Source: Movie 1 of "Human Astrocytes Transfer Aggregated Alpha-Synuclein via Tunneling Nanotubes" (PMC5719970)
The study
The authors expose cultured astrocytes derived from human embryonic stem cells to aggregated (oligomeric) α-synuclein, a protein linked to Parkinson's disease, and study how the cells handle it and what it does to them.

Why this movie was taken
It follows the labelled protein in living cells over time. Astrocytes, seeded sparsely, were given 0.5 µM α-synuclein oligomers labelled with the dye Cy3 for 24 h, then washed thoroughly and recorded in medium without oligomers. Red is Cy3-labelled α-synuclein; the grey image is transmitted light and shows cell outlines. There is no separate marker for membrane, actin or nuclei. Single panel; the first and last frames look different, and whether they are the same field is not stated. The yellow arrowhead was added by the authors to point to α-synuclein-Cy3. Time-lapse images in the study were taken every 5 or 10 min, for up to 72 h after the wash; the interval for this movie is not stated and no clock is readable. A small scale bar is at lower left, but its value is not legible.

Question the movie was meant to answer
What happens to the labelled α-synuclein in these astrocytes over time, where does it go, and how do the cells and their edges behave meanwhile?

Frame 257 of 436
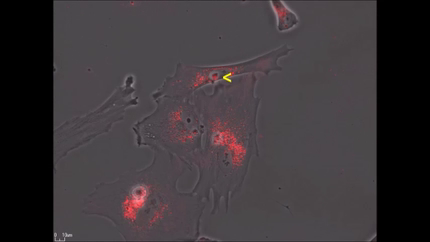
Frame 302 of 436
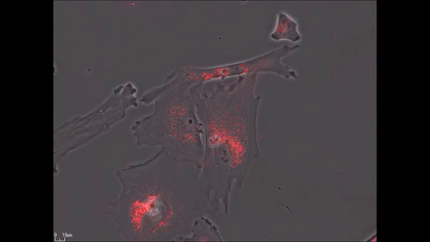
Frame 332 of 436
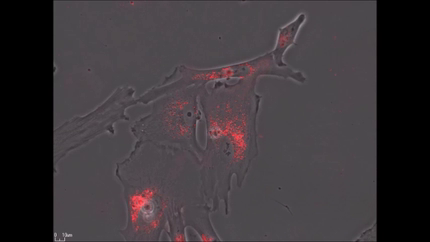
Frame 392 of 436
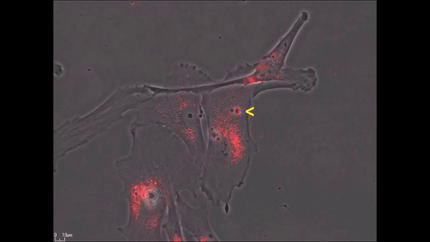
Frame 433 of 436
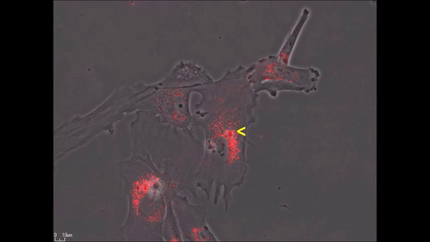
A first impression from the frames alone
Recipient ruffles and forms a cup-like dark body at the clump's border before taking it, as in trogocytosis. Seen: dark curled ruffles of the lower cell sit against the third cell's margin near the clump over several recorded images (309-358). A bright-rimmed dark body then lies against the clump at about 371, and by 383 the clump is inside the lower cell with a small dark companion. The third cell's border barely moves. Inference: the recipient may bite cargo, possibly with donor membrane, from a living neighbour rather than receive exocytosed protein. The companion could be a co-engulfed piece. The long ruffling at this one site raises the possibility that the recipient senses something there.

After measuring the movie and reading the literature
Dark cup-like body precedes protein-clump handover
In one handover between two living human astrocytes, a dark rounded body appears against the giver's large α-synuclein clump at the ruffled border, and ten minutes later the whole clump is inside the receiver with a small dark companion; a similar dot had already travelled with the clump at the giver's edge, and similar ruffles occur at edges without a clump.

The mechanism is untested: there is no membrane or actin marker and images are 10 min apart. The one refuting test that could be run went against part of the claim. Strong dark ruffles lie within 8 px of the clump in 6 of 8 images, but equally often (6 of 8) farther along the same border and at the donor's tip, in 8 of 8 at another gap edge, and in 4 of 8 at three other edges. The idea that the recipient senses the cargo is not supported.

What is seen is one event. Movie 1 holds 29 recorded images, and Fig. 4A' dates the relevant ones. The lower astrocyte has a scalloped, ruffled edge towards its neighbour. In a single image (362, 15h20) a bright-rimmed dark body 5 px wide, roughly 5 µm, touches the α-synuclein clump. In the next image the clump is inside the lower cell with a small dark companion that stays 6-8 px away for three images. Drift is half a pixel or less. The red content of the clump is conserved, so it passed whole.

The companion is weak evidence for a bite. A dark dot of similar size (about 2 px) was at the donor margin under the clump in 8 of 8 earlier images with chosen seeds, and in 6 of 8 by an unseeded trace, moving sideways with it while a recipient-side break stayed put. Against this, stepwise co-movement is not significant, and dark spots remain on the donor border after transfer, so identity of dot and companion is inferred.

The source paper shows this event and names it membrane fusion; its legend, the passages read and the whole Discussion do not mention the dark body or companion. A boundary is visible between the cells straight afterwards, so engulfment of a protruding or just-released body is my preferred reading, about 50%. Trogocytosis proper is about 20%, fusion about 15%, an overlapping or extracellular clump about 15%.

The first transfer in this movie also shows a dark ruffle at the clump, but on a thin process; Movies 2 and 3 cannot test the point. The nearest paper opened, PMC8173980, shows microglia ingesting large vesicles shed by astrocytes. What is left as new is an astrocyte recipient and a cup-like body, once. Labelled donor membrane and recipient actin at under 1 min would decide.

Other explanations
1) Membrane fusion, the authors' reading (Fig. 4 legend): about 15%. For: passage in <=10 min at contact. Against: cell boundary visible in the next images; brief local fusion not excluded.
2) Donor release first, then uptake: included in the best explanation, order unresolved. For: astrocytes shed large α-synuclein vesicles that microglia ingest (PMC8173980). Against: no free clump seen in the recorded images.
3) Clump on, under or between the cells, or recipient overlapping the donor: about 15%. For: strong halo, no z data. Against: the clump stays with the donor's contents for 8 images.
4) Recipient senses the cargo and ruffles there: not supported. Strong dark structures (threshold 14) lie within 8 px of the clump in 6 of 8 images, but also 9-25 px along the same border in 6 of 8, at the donor's tip in 6 of 8, at the lens-gap edge in 8 of 8, and at three other edges in 4 of 8 each. At threshold 20: 3 of 8 at the cargo, 8 of 8 and 6 of 8 at the lens gap and tip. Areas are not corrected for edge length.
5) Drift, splice or arrowhead artefact: rejected for 302-392; a time gap between images 242 and 257 is likely.

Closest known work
Nearest opened: PMC8173980 (passages read), same group: astrocytes shed large α-synuclein vesicles that microglia ingest, and microglia in contact draw out deposits. Same: large glial α-synuclein deposits passed to a contacting cell that engulfs. Differs: microglia receive. Left as new: an astrocyte as recipient and a dark cup-like body just before uptake, in 1 event.
PMC5719970 (source, opened): same event, read as fusion.
PMC10820749 (passages read): Müller glia pass dying-cell cargo to neighbours and microglia, with phagocytic cups and probable glial material. Differs: zebrafish retina, apoptotic cargo.
PMC7956485 (not opened, search abstract): trogocytosis review, non-immune cells included.
PMC8527836 (not opened, search abstract): microglia share α-synuclein through F-actin connections.

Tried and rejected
Cargo-specific ruffling: came out against. Clump partly bitten: no, red conserved. Companion newly cut at the cup: weakened by the earlier dot. Stepwise dot-clump correlation: not significant. First border-band ruffle score: discarded, it mixed ruffles with donor border and puncta. Border trace misses the dot at 257 and 302 and catches the arrowhead at 287 and 317. After transfer dark spots remain along the donor border (227,77), (233,77) at 377, so the dot's disappearance from the border could not be shown. Red peak at 332 jumped to another punctum and was replaced by a visual position. Movie scale bar not read (black crop). Movies 2 and 3: no comparable border.

